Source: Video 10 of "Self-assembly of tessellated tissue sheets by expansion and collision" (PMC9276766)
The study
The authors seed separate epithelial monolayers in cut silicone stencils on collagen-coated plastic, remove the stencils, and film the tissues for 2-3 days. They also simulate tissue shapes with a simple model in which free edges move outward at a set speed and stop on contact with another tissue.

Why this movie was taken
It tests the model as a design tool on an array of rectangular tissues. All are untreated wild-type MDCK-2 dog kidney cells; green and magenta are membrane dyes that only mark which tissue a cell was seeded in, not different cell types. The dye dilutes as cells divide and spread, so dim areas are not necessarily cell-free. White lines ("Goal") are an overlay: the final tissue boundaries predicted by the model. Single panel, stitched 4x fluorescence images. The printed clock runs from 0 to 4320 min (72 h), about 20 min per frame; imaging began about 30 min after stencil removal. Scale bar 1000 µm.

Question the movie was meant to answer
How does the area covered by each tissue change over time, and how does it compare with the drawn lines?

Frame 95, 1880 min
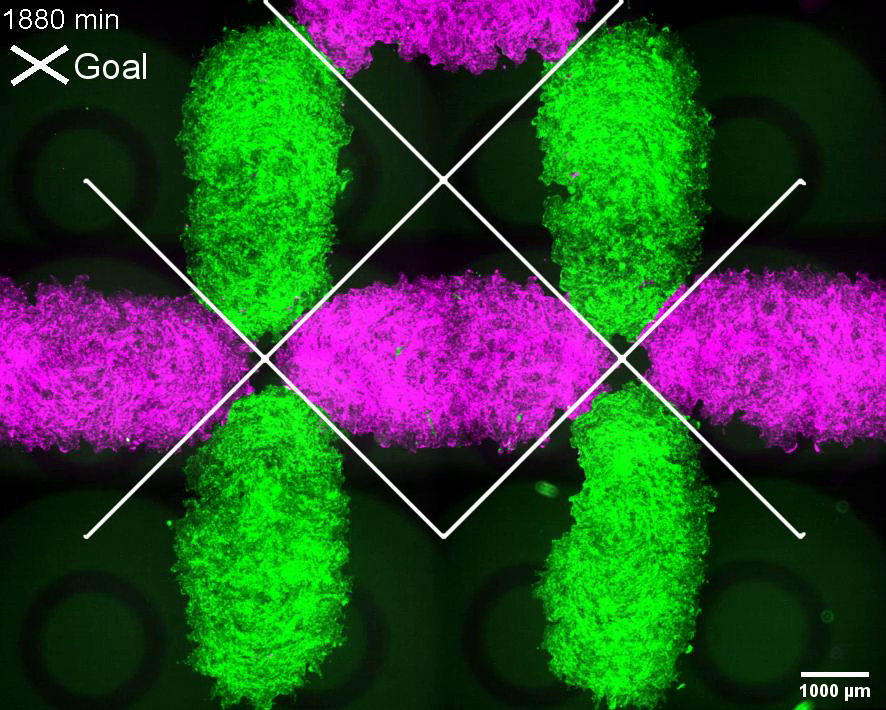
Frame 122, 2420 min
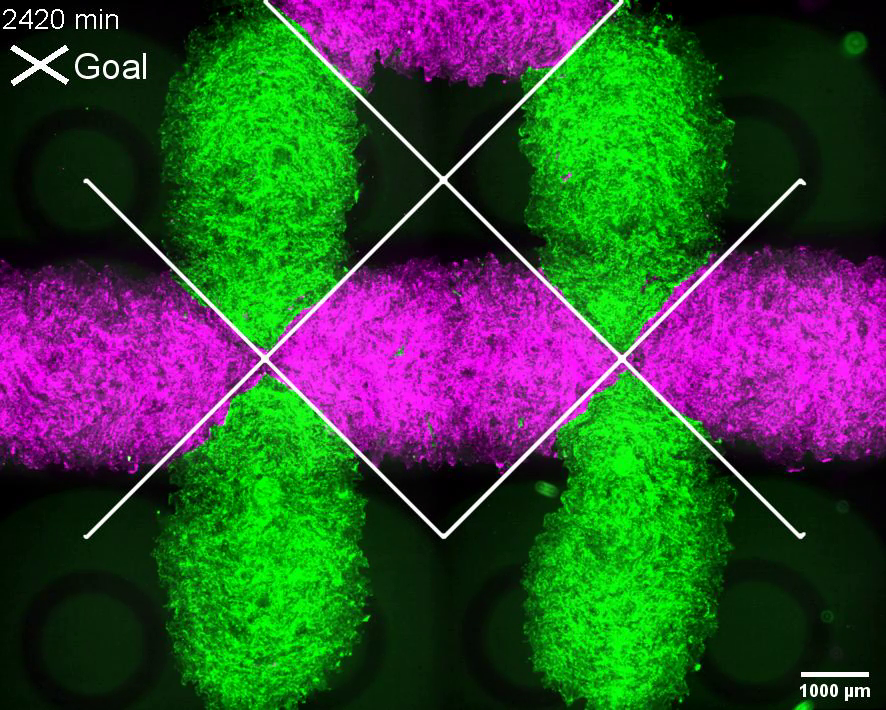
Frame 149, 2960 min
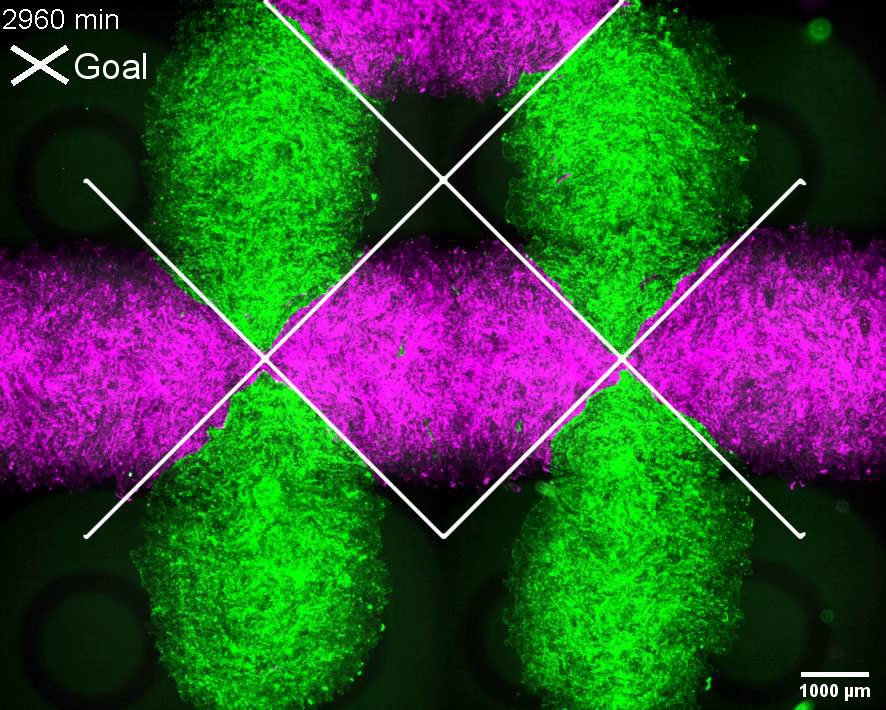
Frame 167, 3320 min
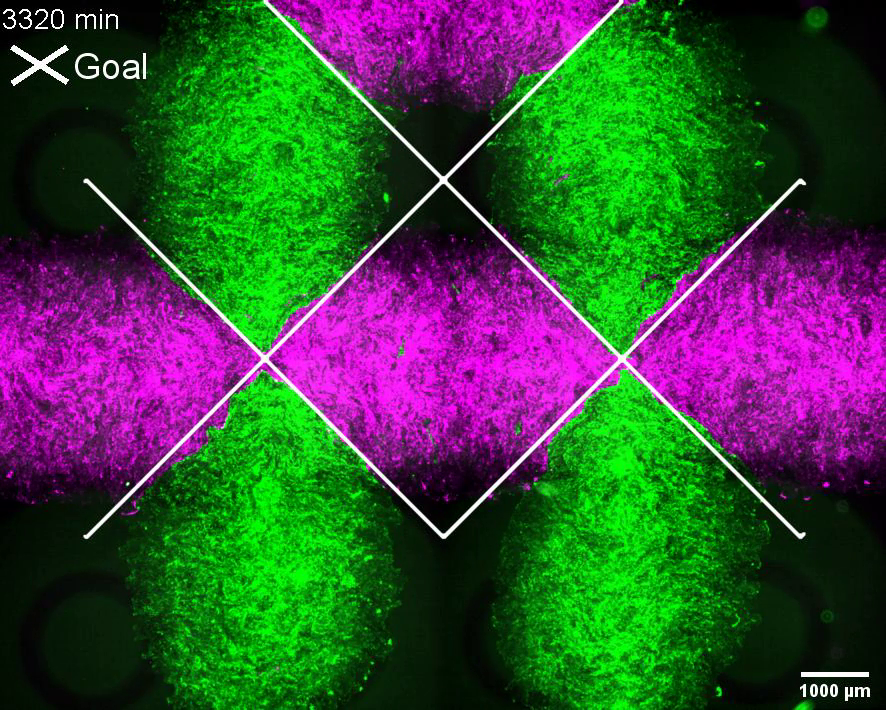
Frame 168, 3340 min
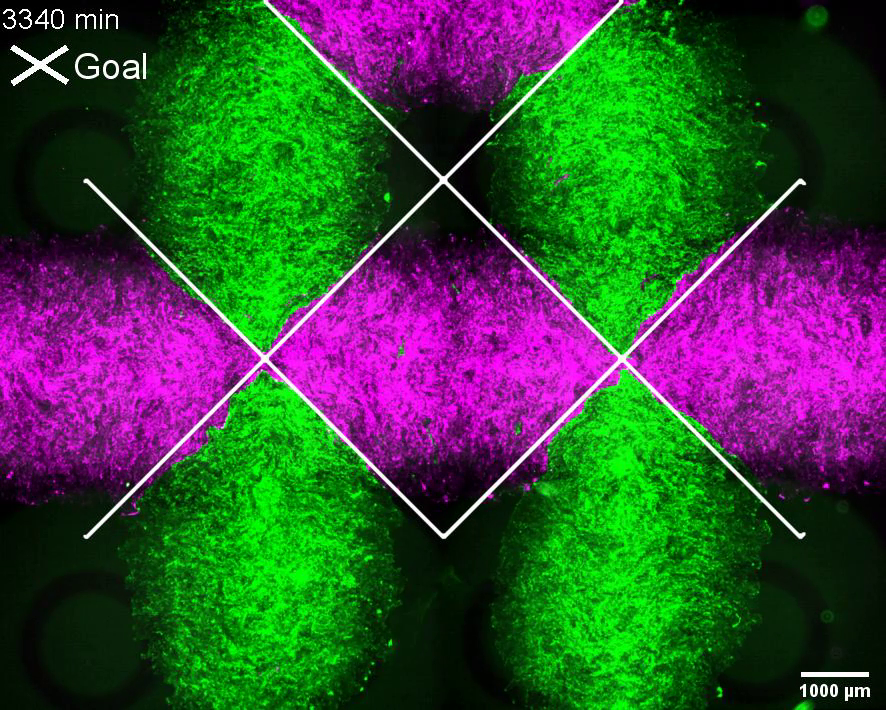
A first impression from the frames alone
The clear boundary oversteps mostly run one way: horizontal tissues into vertical ones. Seen: the conspicuous offsets from the predicted lines are the left-hand tissue into the lower-left, the central into the upper-left and lower-right, and the right-hand into the upper-right. The horizontal tissues also take both side corners. Local give-back occurs, but no vertical tissue shows an equally large invasion. Opposite-facing seams are displaced in opposite senses, so a simple channel shift cannot explain it. Inference: the horizontal group may be slightly denser, faster or released with a wider footprint, or its dye may affect cells or detection differently. Dye and orientation are fully confounded here, so an apparently identical array may contain a systematic bias the model lacks.

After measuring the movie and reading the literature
Tilted starting strips largely explain boundary oversteps
Tissue borders miss the drawn lines largely because the strips start about 3 degrees tilted and with uneven edges, so fronts of equal speed meet off the ideal lines; the ten measurable borders do not show that horizontal (magenta) tissues beat vertical (green) ones.

When identical kidney-cell sheets advance at one speed and stop where they touch, their seam lies halfway between their starting edges. The reader saw seams miss the drawn lines in a way that seemed to favour horizontal, magenta tissues, and suspected density, speed or dye. The decisive tests, a dye swap, nuclear counts and phase-contrast seams, cannot be run on this single array.

The four named oversteps are real: 155, 153, 149 and 79 µm at 72 h, and robust to channel weighting. The contest is not demonstrably one-way. Magenta leads at 6 of 10 seams; the signed mean is +51 ± 36 µm over eight crossing seams (p = 0.20) and +21 ± 35 over ten (p = 0.56). The upper-right vertical tissue enters the top one by 135 µm. What dominates is an alternating pattern around each crossing.

That pattern is latent at time zero. Seven of eight strips are turned about 3° the same way; the cropped eighth reads less. The lines are an ideal 45° lattice. The equal-distance boundary between real frame-1 footprints gives an alternating term of 72 µm against 83 observed. Untilting those footprints numerically reduces it to 5. Pre-contact fronts at 540 and 980 min raise the correlation with final seams from 0.70 to 0.88 and 0.91.

The account is incomplete. Frame-1 geometry gets 6 of 10 signs right, the 540-min fronts 8, the 980-min fronts 7. The central/upper-left overstep grew after contact, from +5 to +79 µm (+53 on matched points), so geometry does not cover it fully. A 2° rotation of the overlay with a constant bias fits equally well.

The proposed biological causes find little support. Fronts advance alike, 363-402 µm for three magenta and 364-404 for four green tissues by 980 min. Mean drift after contact is about 10 µm, whereas Video 5 shows 142-187 µm for known mismatches and 14 for a control. Density was not measured, and a dye effect of a few tens of µm remains possible.

The paper holds the rule: equal speed, pinning, simulations from actual positions, errors of about 60-105 µm, 100+ µm accuracy. The rectangle array is in none of the figures I viewed, and I found no signed offsets or tilt reported.

One loose end: in Video 9 all eight seams of two enclosed magenta tissues moved outward after contact, and Fig. 5b looks similar. Enclosure and display colour coincide there, and Video 10's central tissue gives mixed results.

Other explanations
1. Horizontal tissues faster: against. Mean front advance by frame 50: 402, 370, 363 µm (3 magenta, excluding cropped top at 246) versus 394, 394, 364, 404 (4 green). About 3%.
2. Horizontal tissues denser, pushing after contact: weak. Matched drift is magenta-ward at 7 of 10 seams, roughly zero at 1 and negative at 2, mean about 10 µm; the central tissue is mixed (+53, 0, +22, -34). Density cannot be counted here. It may contribute to the central/upper-left seam. About 8% as main cause.
3. Wider release footprint: true but small. Minor axis 51.5 (magenta) versus 48.5 px (green), about 20 µm per side; already inside the footprint map, which predicts a +22 mean. About 6%.
4. Dye effect or detection bias: reweighting hardly moves seams; one matched two-dye control shifts +14 µm. Dye and orientation stay fully confounded in Video 10, so a residual of a few tens of µm is not excluded. About 5%.
5. Overlay rotated about 2° plus a +51 bias also fits the 8 seams (RMS 48 µm), as well as the frame-50 fronts do (RMS 48). This is also an artefact of the reference lines, and cannot be fully separated from tilt; tilt is measured directly.
6. Simple channel or overlay shift: fitted 17 and 11 µm only. The reader was right to reject it.

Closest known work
PMC9276766 (source, opened) is nearest: the same rule, that seams follow initial footprints at equal speed, with similar errors. Left over: tracing this array's misfit to strip tilt and front unevenness, a detail of one movie, not new biology. PMC7498264 (opened): MDCK edge speed about 29.5 µm/h regardless of initial size, shape and density, except slower at tight curvature; single tissues. PMC13187718 (opened): equal-speed, stop-on-contact bacterial populations form Voronoi tessellations; point inocula. PMC4831833 (abstract opening only): monolayer edge speed depends on confining geometry.

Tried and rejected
First offset pass included the void beside the top tissue and gave false values near -190 and -250; replaced by contact-only points. An apparent push by the central tissue on all four seams in unequal point sets became mixed with matched points. Overlay translation rejected by fit. Frame-1 footprint alone failed in sign at 4 of 10 seams. Frame-50 fronts, despite the highest r, have the wrong sign at 3 of 10 seams, including the named central/upper-left seam. Phase-contrast seams, nuclear counts and dye swap cannot be run on this movie.

